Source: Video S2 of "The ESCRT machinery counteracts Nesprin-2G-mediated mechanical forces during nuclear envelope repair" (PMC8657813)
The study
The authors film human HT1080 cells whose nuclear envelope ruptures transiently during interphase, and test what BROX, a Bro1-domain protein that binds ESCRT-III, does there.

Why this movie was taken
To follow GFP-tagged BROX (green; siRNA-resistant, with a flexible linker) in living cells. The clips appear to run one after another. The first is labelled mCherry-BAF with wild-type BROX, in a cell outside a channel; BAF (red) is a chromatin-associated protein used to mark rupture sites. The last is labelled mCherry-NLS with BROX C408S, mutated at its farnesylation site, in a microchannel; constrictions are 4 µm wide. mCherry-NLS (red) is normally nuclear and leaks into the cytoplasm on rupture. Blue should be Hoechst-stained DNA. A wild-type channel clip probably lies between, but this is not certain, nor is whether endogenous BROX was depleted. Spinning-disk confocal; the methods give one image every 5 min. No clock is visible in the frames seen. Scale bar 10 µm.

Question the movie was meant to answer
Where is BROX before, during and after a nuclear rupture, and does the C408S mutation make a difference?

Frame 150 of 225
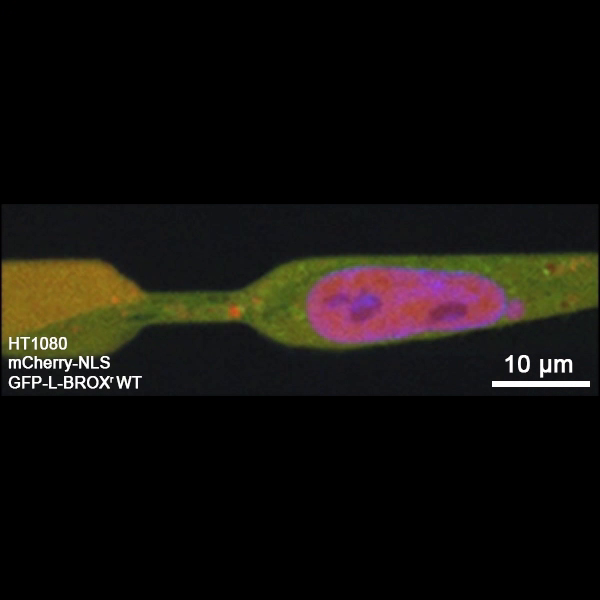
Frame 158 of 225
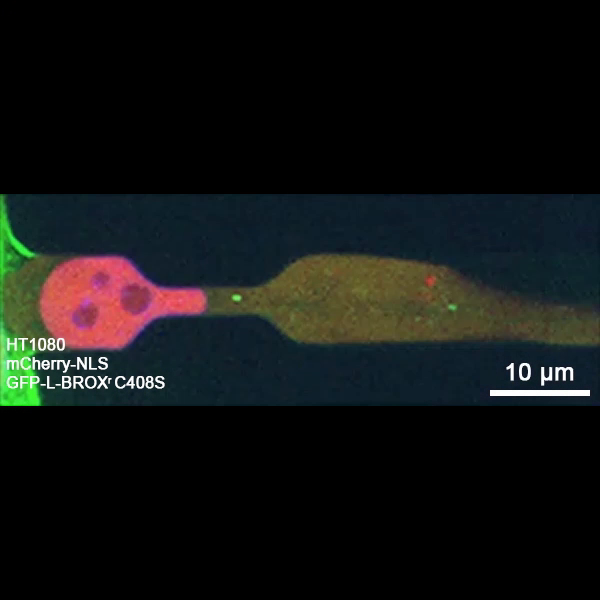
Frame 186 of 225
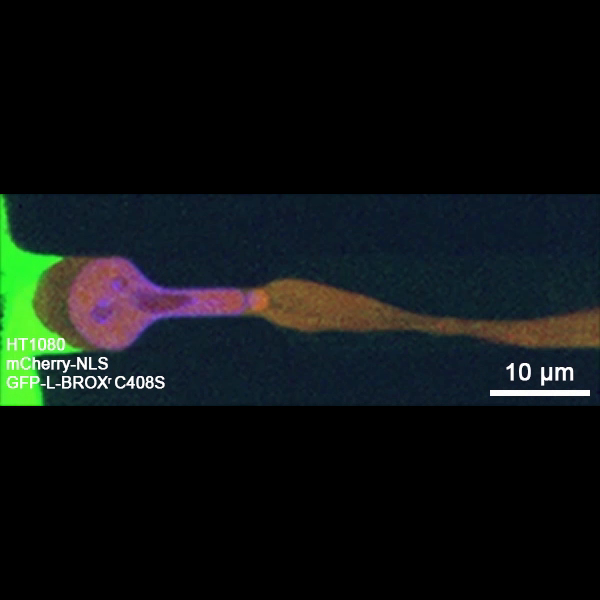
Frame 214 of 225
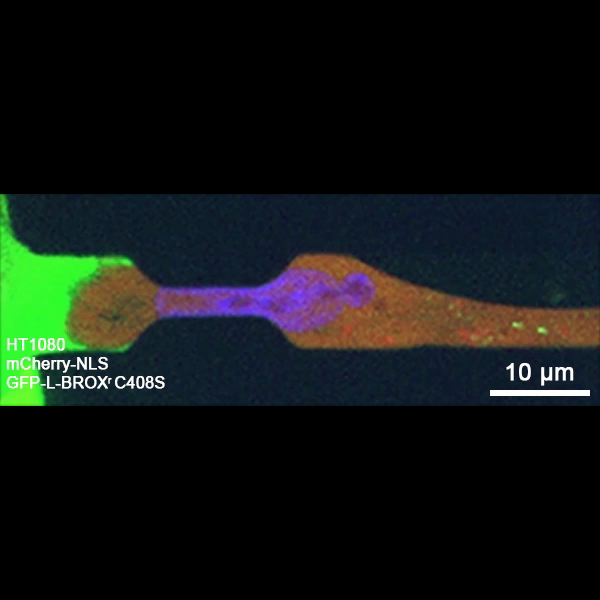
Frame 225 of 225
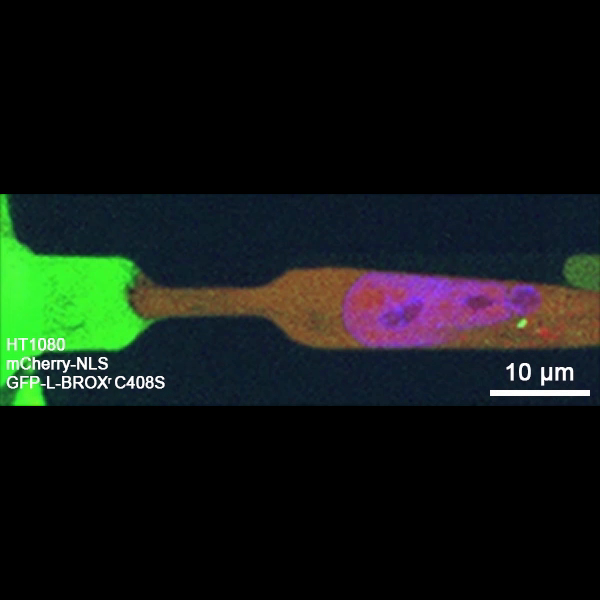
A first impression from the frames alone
The confined mutant nucleus leaks and reseals repeatedly, while the unconfined mutant nucleus recovers after one leak. Seen: NLS is high at 181, much lower at 186-187, partly recovered around 193, low again at 206-214, and only partly restored at 225. The notes count at least six bleb collapses. The unconfined C408S cell leaked once and nearly refilled by 115, and the confined wild-type nucleus had far fewer collapses. Inference: loss of BROX recruitment may matter little at rest but leave a patch that fails under sustained load, perhaps because BROX regulates force on the nucleus or envelope-cytoskeleton coupling at the hole rather than membrane closure itself. Alternative: longer residence in the neck alone explains it.

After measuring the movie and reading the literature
A squeezed nucleus leaks and refills repeatedly
In one cell stuck in a narrow channel, a nucleus whose BROX protein cannot reach the wound leaked again at least six times through the same bulge; the one matching normal-BROX cell leaked again once in a quarter of the time, so these films cannot tell whether BROX is the cause.

What could not be tested comes first. The reader's claim needs re-leak rates in many matched cells and a force perturbation in the channel; the movies give one selected cell per condition and no such perturbation. The cause therefore stays open.

What is seen is clear. In one confined C408S cell, nuclear mCherry-NLS is steady to frame 183 and falls sharply at 184. A uniform rule then calls six further rise-then-fall events in the neck, four of them even at the strictest threshold. At those four the far lobe of the nucleus falls with the tip and Hoechst holds steady, so this is not focus or bleaching. The cytosol brightens at most but not all falls: it does not at 205 or 211. The leading bleb refills above cytosol level and empties within one frame.

The wild-type partner re-leaks once, at 140, in 8 neck frames against 33 for C408S. That is 1.5 against 2.2 per hour, indistinguishable with two cells. Across nine channel clips, 5 of 5 with impaired BROX or BROX recruitment re-leak and 1 of 4 competent clips does; pooled, 11 events in 73 neck frames against 1 in 22. This leans towards a BROX effect but is not significant by rate (about 0.2) and weakens at a 10% threshold. The clips are chosen, two are noisy or lack a baseline, and competent nuclei leave the neck quickly.

The best account is a bleb that keeps failing while the nucleus is driven through, with many chances because this cell stayed long. Residence alone is not enough: one siCHMP7 nucleus drops again after exit, an unconfined knockout cell re-leaks by eye, and the C408S nucleus refills slowly once out. A BROX effect on re-failure remains almost as likely.

The claim that BROX matters little at rest rests on one unconfined cell that leaked once. The paper's group data contradict it: slower C408S recovery and more rupturing cells after BROX depletion.

The paper already proposes that BROX relieves force on the nucleus, and one plotted siBROX trace dips twice. It gives no repeat count in the neck in what I read. Its Fig S1D example appears to be a late re-rupture of this nucleus. Since recovery is timed to 0.9 of the prior ratio, chained leaks could be read as one slow repair; that is inference. Repeated rupture at one bleb is published, so this is one more case of a known behaviour.

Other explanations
(1) Failed BROX recruitment leaves a patch that re-fails under load. For: 5 of 5 impaired v 1 of 4 competent clips at 6% (Fisher about 0.05 by hand, post hoc; not significant at 10%); pooled rate about 3-fold higher; siBROX trace in Fig S1A dips twice, siCTRL traces do not; siBROX used in this experiment (S1D-E legend). siCHMP7 re-leaks also fit, since BROX is not recruited there, but CHMP7 loss removes ESCRT-III too. Against: wild type re-leaks; pooled rate not significant. About 0.35. (2) BROX loss matters little at rest. For: this one unconfined C408S cell leaks once. Against: Fig 1G, Fig S3E (longer C408S recovery, viewed), Fig 2J (more siBROX cells rupture), unconfined deltaBROX cell. Under 0.05. (3) One hole never closes while import and volume fluctuate. Against: bleb holds NLS above cytosol (183 v 134 at 198) before emptying. Partly open, about 0.1. (4) Focus, bleaching, segmentation or splice. Under 0.05.

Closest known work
Nearest opened: PMC13761373 (passages): blebs are persistent sites of repeated rupture, 2.2 per bleb in wild-type MEFs, 4.6 with VPA. Same: repeated rupture at one bleb. Different: unconfined MEFs, no BROX. Source PMC8657813 (opened): same cells; BROX loss raises rupture frequency and slows recovery; no repeat count in the neck. PMC5896979 (passages): rupture calling in constrictions, slower return after CHMP7 depletion; no repeat rate in passages read. PMC12583611 (passages): ruptures in 3 um channels; no repeat passage found. PMC4833568: not available, not read. Left as new: only a repeat count in a C408S nucleus in a neck, n = 1.

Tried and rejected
Artefact checks do not explain the drops. My first comparison (7-8 v 2 events, p = 1.0) counted the weak 142 dip; at its strict threshold of 18 units or more it gave 4 v 0, also p = 1.0. I therefore withdraw 'similar rates' and say 'not distinguishable'; wild type's low N/C after rupture also limits how big a drop can be. Automatic tracing of the unconfined clips failed, so they were judged by eye. mmc6 frames 19-20 are segmentation failures and were excluded. mmc2 judged by eye only.

